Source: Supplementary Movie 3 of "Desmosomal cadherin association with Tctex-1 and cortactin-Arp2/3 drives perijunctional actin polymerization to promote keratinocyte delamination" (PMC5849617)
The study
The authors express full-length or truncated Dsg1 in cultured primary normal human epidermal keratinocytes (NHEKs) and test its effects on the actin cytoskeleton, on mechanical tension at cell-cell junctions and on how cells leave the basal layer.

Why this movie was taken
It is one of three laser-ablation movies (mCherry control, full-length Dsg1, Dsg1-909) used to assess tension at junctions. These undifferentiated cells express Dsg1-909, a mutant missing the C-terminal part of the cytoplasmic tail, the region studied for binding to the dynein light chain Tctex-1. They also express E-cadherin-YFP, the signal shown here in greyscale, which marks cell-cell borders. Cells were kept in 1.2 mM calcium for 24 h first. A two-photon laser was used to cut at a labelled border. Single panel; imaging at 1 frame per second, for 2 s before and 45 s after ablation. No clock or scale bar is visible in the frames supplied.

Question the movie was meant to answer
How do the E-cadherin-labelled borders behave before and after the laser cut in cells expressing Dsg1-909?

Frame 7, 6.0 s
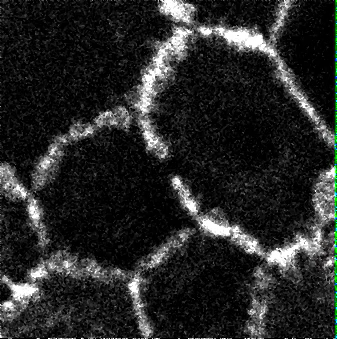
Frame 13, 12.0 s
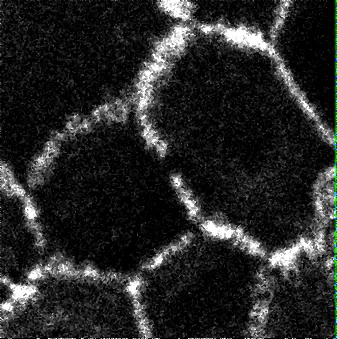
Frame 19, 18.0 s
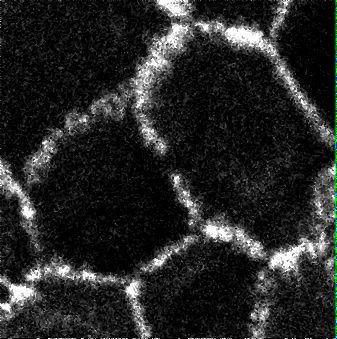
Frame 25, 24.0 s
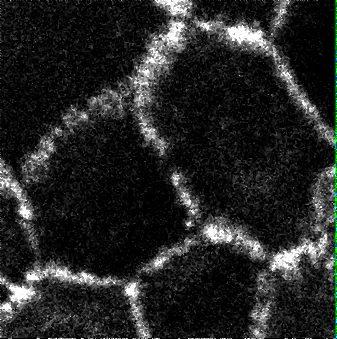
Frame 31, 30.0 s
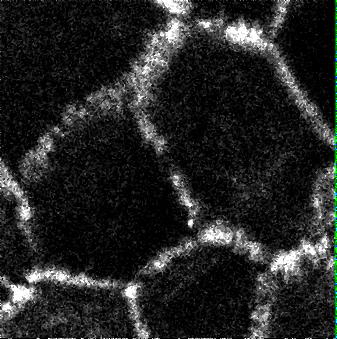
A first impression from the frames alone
The cut edges look pinned, while the strain appears near the vertices. Seen: both tips facing the gap stay almost in place for 44 s while the end vertices move apart by about a third of the border's length. The weak signal that returns lies on the straight line between the tips. A freely severed tensile border would be expected to pull its ends back with the vertices. Inference: the border may be only bleached or partly severed at the focus, or held by cortex, keratin-desmosome links or substrate contact outside the section, with yielding transferred to the vertex regions. This would change what vertex recoil measures here, because the two half-borders may still be anchored in the middle.

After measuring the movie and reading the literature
Laser-cut cell border stretches unevenly, not pinned
In one filmed laser cut between skin cells the dark gap does not widen, but only one half of the border stays put while the other follows its corner, and returning signal hides a modest stretch in the middle, so the border is unevenly stretched rather than held at its centre.

The tests that would settle the mechanism (bleaching-only pulse, membrane dye, actin and keratin imaging, z-stacks) are not available for these cells. What follows is one film per condition.

When a border between two epithelial cells is cut, its ends are expected to pull back with the corners they are attached to. The first reader saw tips that stay put while corners separate, and suggested that the border is bleached, partly cut or anchored in the middle.

The visible part is right in Movie 3: the gap is about 21 px wide at once and no wider 24 s later, after which it fills. But its edge is only where fluorescence stops. Texture tracked behind the edges, with 24 repeats per point, tells another story. The lower tip moves 1.7 px, within error of a static patch (2.3 px), while its vertex border leaves by 18 px and a dark zone opens. The upper tip moves 9 px, most of its vertex's 14. So one half is held, not both. The distance between the two tip patches grows by 24%, the same as between the vertices. The middle is not fixed.

With mCherry, the gap also fails to widen visibly, yet both tips travel 10 and 17 px in the same direction. With Dsg1-FL, motion is near tracking error; there the gap does not refill and does widen slightly (16 to 19.5 px). Static tips on both sides therefore occur in none of the two cuts that opened. A still-connected, unevenly stretched border fits these two best, but connection is inferred, and the missing refill in Dsg1-FL speaks against assuming it everywhere.

Hit cells also change size. The left cell in Movie 3 gains 42-47% and the right cell in Movie 1 31-49%, depending on method; the other two measurable hit cells gain only about 10% and 7%. Where enlargement is large, sides that do not belong to the cut border move too: 21 and 10 px in Movie 3, against 1 px at a distant border. Loss of contractility, swelling or flattening could cause it, and border tilt through one optical section could contribute. Whether enlargement drives the stretch is untested.

The paper measures vertex distance and does not discuss tips, though Fig. 6a displays stumps left behind by the vertices. Supplementary Figs 3-7 contain no ablation data. Nearest in print is PMC6424563, where vertex recoil is complicated by medial-apical tension and cut cells expand; bleach-versus-cut is a known concern. This is a modest caveat about single example films, and not evidence against the paper's averaged difference.

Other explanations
1) Local holding of ONE half-border with yielding at one vertex (Movie 3, lower half): about 17%. For: tip 1.7 px against vertex 18.4 px, and a dark zone opens there. Against: 1 of 2 opened cuts only; molecular anchor untested.

2) Focus or tilt: stump and vertex lie at different heights as the border sheet leans through one optical section: about 15% as main cause. For: the up-left border widens (4.9->5.9) and stumps fade by half. Against: far-right border stays in place (1 px), though it too widens (3.2->4.6), so focus is not excluded. Needs z-stacks.

3) Both halves anchored in the middle by keratin-desmosome, substrate or hidden cortex (the reader's reading): about 5%. Against: 0 of 2 opened cuts have two static tips, and tip-to-tip distance grows in 3 of 3.

4) Bleaching only, with no mechanical effect: about 3%. Against: vertex separation of 31-36 px begins after the pulse in Movies 1 and 3, though only 2 pre-pulse frames exist.

5) Drift or spliced frames: excluded as the cause. Remaining about 5%: none of these.

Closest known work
Nearest: PMC6424563 (opened, a check, passages). Xenopus E-cadherin-3xGFP junction cuts scored by vertex separation; vertex recoil went against vinculin because medial-apical actomyosin carries tension, and a medial cut expands the hit cell. Same: vertex recoil is not only line tension; hit cells expand. Differs: tissue, medial cut for the expansion, no tip tracking in the passages read.
PMC10366990 (opened): too weak a laser only bleaches and does not rupture the cytoskeleton. Same ambiguity, fly tracheal cells.
PMC11518831 (opened): lack of recovery over 30 s taken as proof of severing actin fibres. Here 2 of 3 gaps do recover, but E-cadherin may diffuse.
PMC8476025 (opened): pulsed-laser wounds tear membranes and remove E-cadherin beyond bleaching; larger fly wounds.
PMC6550071 (opened): mammary cell recoil, no tip analysis in passages. PMC6787039 (opened): opening velocity proportional to tension, the usual reading. PMC5361196 (opened): no ablation passage.
Left as new: only the half-by-half displacement in these example keratinocyte cuts.

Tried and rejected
'Both tips pinned' rejected by 2D tracking. First watershed leaked; redone with the cut border drawn in, still unreliable for Movie 2, so Movie 2 was redone with an extra border line. Half-maximum gap width fails once refill begins. The 1D tracker misread the synthetic stretch by 9-45% and gave inconsistent tracks in Movie 1, so only 2D patches carry the claim; these are also 5-34% low on synthetic data. 'Hit cells expand' as a general rule was narrowed to 2 of 4. Drift and repeated frames rejected. Nine literature searches (of which seven up to) returned no report of static tips with moving vertices in keratinocytes; they cover only open titles and abstracts.

